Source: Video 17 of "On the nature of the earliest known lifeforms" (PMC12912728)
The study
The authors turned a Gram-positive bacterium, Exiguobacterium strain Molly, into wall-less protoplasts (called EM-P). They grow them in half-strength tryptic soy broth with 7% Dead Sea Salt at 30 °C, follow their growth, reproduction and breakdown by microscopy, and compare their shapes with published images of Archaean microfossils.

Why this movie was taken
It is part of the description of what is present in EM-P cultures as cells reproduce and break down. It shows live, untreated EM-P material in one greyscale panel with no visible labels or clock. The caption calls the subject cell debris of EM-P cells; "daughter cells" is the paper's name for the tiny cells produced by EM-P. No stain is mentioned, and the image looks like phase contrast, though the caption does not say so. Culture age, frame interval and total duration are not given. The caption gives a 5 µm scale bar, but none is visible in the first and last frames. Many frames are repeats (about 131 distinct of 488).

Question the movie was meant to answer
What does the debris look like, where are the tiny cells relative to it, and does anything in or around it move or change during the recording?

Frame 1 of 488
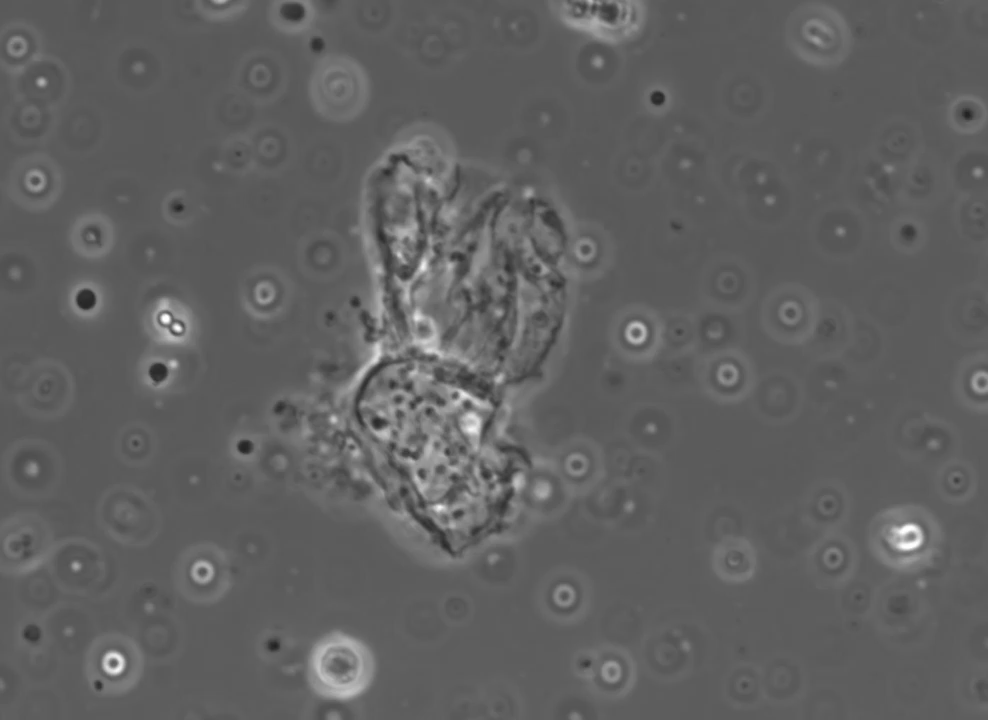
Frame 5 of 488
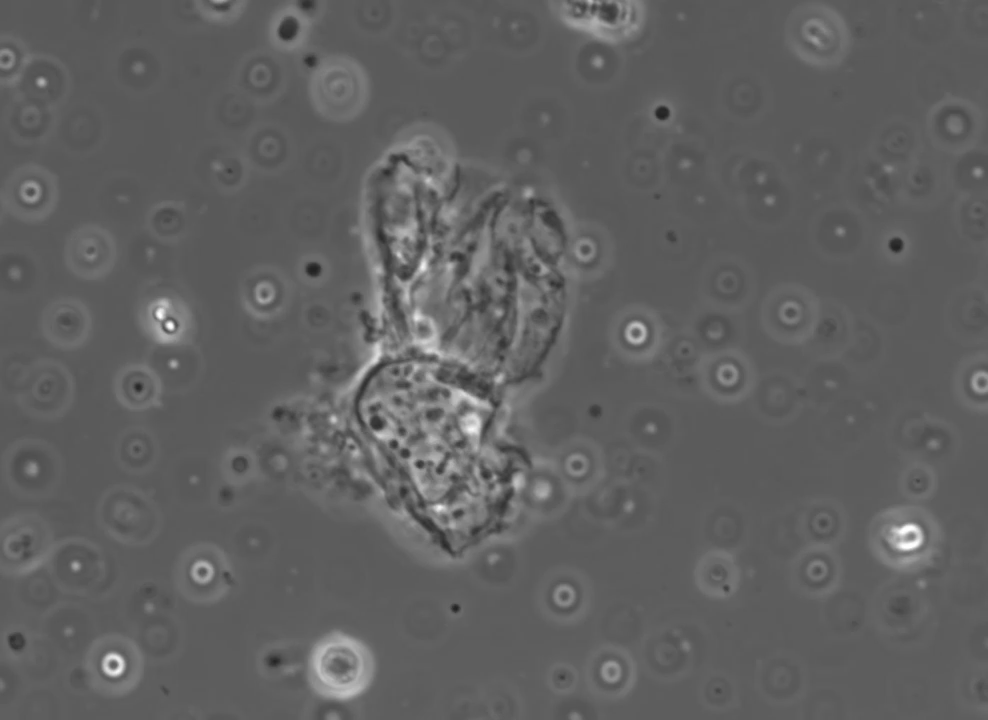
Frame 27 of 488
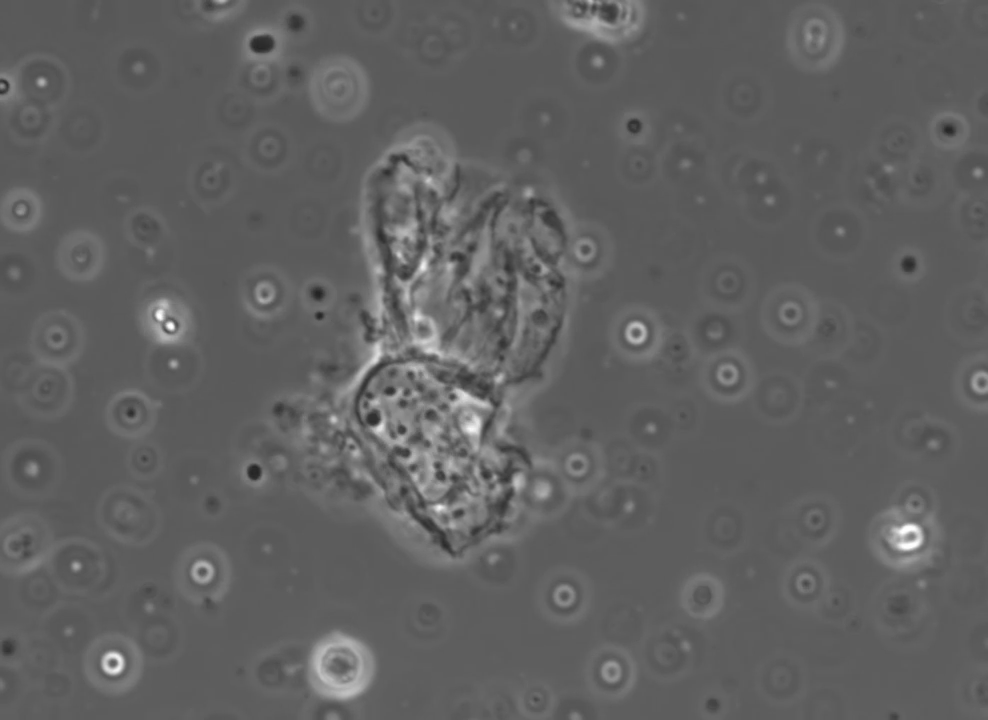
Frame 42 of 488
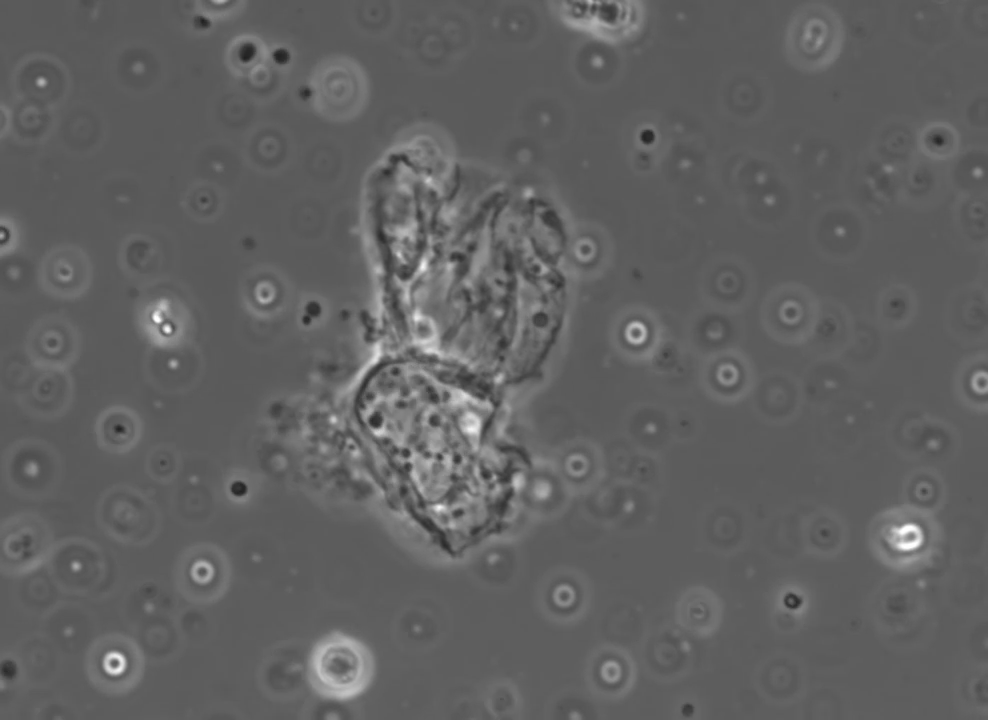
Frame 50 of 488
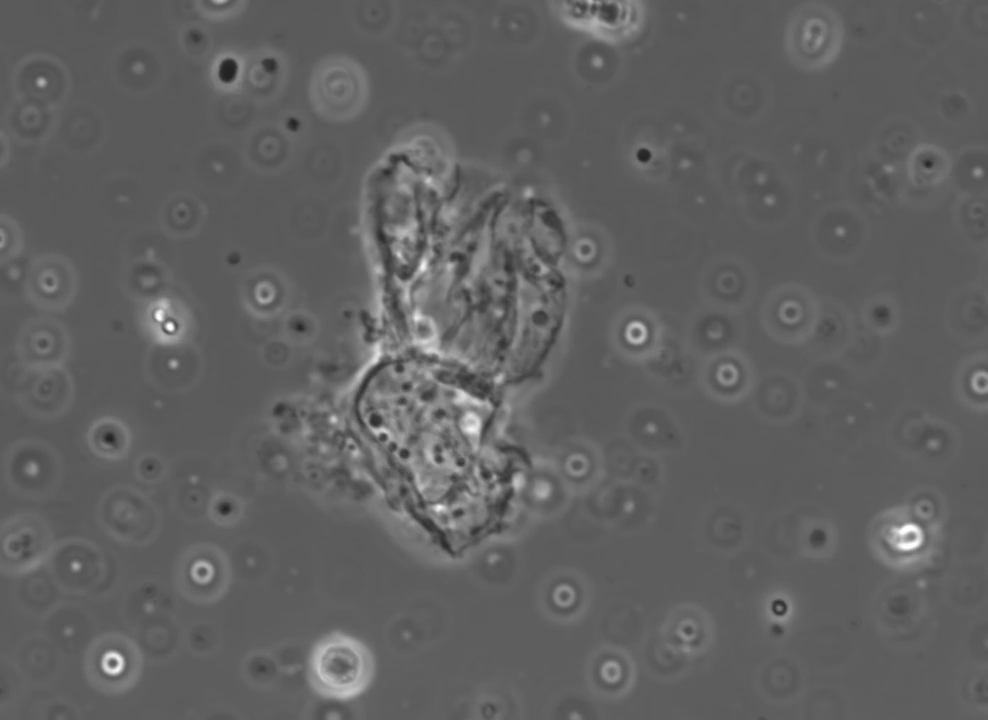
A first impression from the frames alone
A fluid, granule-filled compartment persists inside otherwise collapsed remains. Seen: small dense granules rearrange repeatedly in the upper and middle pouch within an unchanged border, while the tip and lobe folds hold still. Free bodies just outside are carried by a shared drift, yet the granules reshuffle without being swept out. Inference: an internal vesicle survived, or the torn membrane resealed, so 'debris' may still hold a separate compartment that could shelter daughter cells. Thermal motion explains the movement, so it is not evidence of life.

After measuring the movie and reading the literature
Loose granules trapped in a bacterial debris pouch
In one pouch within the collapsed remains of a wall-less bacterial cell, about 36 visible granules jiggle loosely and stay put while most bodies outside drift past, most likely because an internal vesicle outlived its cell, although the pouch's seal was not tested.

What could not be tested comes first: no tracer, z-stack, membrane dye, killed control or footage of the collapse exists. The pouch's seal, its origin and the identity of its granules are therefore inferred. Everything measured concerns one pouch in one movie.

When these wall-less bacteria age, they form hollow vesicles, bud tiny daughter cells into them and lyse. This movie shows one collapsed cell, with folded lobes above a dark-rimmed pouch.

The observation holds. Across 131 distinct frames the pouch interior flickers about twenty times more than tip or lobes. Its granule pattern is forgotten within about ten distinct frames while the tip barely changes. Of 4,734 granule detections, 5.2% sit at lasting sites, two in all; the same test calls 92% of tip detections fixed. The lobes are not wholly still, for they hold a few moving spots.

The first reader's main refutation was granules sharing the outside drift. Outside bodies average 1.16 px down and 0.80 px left per distinct frame; 266 pouch tracks average 0.01 and 0.05. When that drift was added to the pouch data, the tracker recovered most of it. Around 36 granules are detected early and 35 late, and none of 227 tracks crosses the edge. Two facts temper this. Only 46 of 61 long outside tracks moved downstream, and 3 of 5 near the debris. And any confinement gives zero mean drift, so a sheltered, leaky pocket remains possible.

The likeliest cause is ordinary here: a vesicle that outlived its cell, about 65%. Three granular vacuoles in Video 2 show the same reshuffling in intact cells, and Video 9 shows vesicles lasting in lysed ones. The paper says lysis frees vesicles before they break and shows granule-bearing vesicles amid debris. The 2024 paper already describes highly motile daughter cells in vesicles, and Listeria internal vesicles survive rupture of the mother. The pouch's angular outline counts against this. Resealing of torn membrane is possible but unsupported.

The small addition is a correction. The paper prints this object and labels its granules as attached to membrane debris. In this pouch about 5% of detections behave as fixed; the rest shift position, though long loose tethers are not excluded. This says nothing about the paper's other, stained examples of attached spheres.

Whether the granules live, and whether they swim or only jiggle thermally, cannot be told. Small and large fluorescent tracers with a z-stack would separate vesicle from pocket.

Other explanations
1. Pocket or cage of folded membrane, open somewhere but sheltered: about 25%. For: angular shape, adjacent folded lobes, and folded membrane debris in the paper's stained images. Against: complete-looking rim in the focal plane, stable count, no crossing. Not excluded.
2. Torn membrane that resealed around granules: about 7%. For: lysis fragments form vesicles in other bacteria (abstract only). Against: no sealing event seen; a pre-existing vesicle is simpler.
3. Most granules attached to membrane, as the paper's caption says: about 2%. For: 5.2% of pouch detections, at 2 sites, are fixed. Against: the other detections are not, while the same test finds 92% fixed at the tip. Loose tethers longer than a few pixels are not excluded by this test.
4. Granules above or below an open sheet: about 1%. Against: they should share the drift, and added drift is recovered by the same tracker. Weakened because 2 of 5 long tracks near the debris did not drift.
5. Stage drift, repeated frames or compression: excluded, since tip and lobes stay steady.
Swimming versus thermal motion: cannot tell without a clock or killed control.

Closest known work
Nearest: PMC10963365 (opened by passages), same organism and group: late cells are hollow with intracellular vesicles containing 'highly motile daughter cells', released by rupture of cell or vesicle membrane. Same: mobile bodies within a vesicle. Left as new: only the measurement, in one object, that a pouch in collapsed debris keeps loose granules against outside drift.
PMC5123018 (opened by passages): Listeria L-form internal vesicles freed by deliberate rupture of the mother gave colonies in 27% of transfers (n=15). Same: vesicle outlives parent. Differs: species, deliberate rupture, viability tested.
PMC3368840 and PMC9500057 (abstracts only): L-form internal vesicles.
PMC4834629 (abstract only): lysis fragments form vesicles.
PMC12912728: source, read by passages plus figures.

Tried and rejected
Stage drift and repeated frames: rejected. Downstream accumulation and border crossing: none found. Open-field windows of the pouch's shape gave only 1-10 tracks each, one of five with dx positive and one differing only in dx sign from drift, so uninformative; replaced by the added-drift control, which under-reads drift by about 13-18% at outside speed. Rim at y=430: failed measurement. First tracking script gave no output, redone in a check. Viscosity from the lower inside MSD: dropped, size and linking limit confound it. Absolute speeds: dropped, no frame interval or visible scale bar.

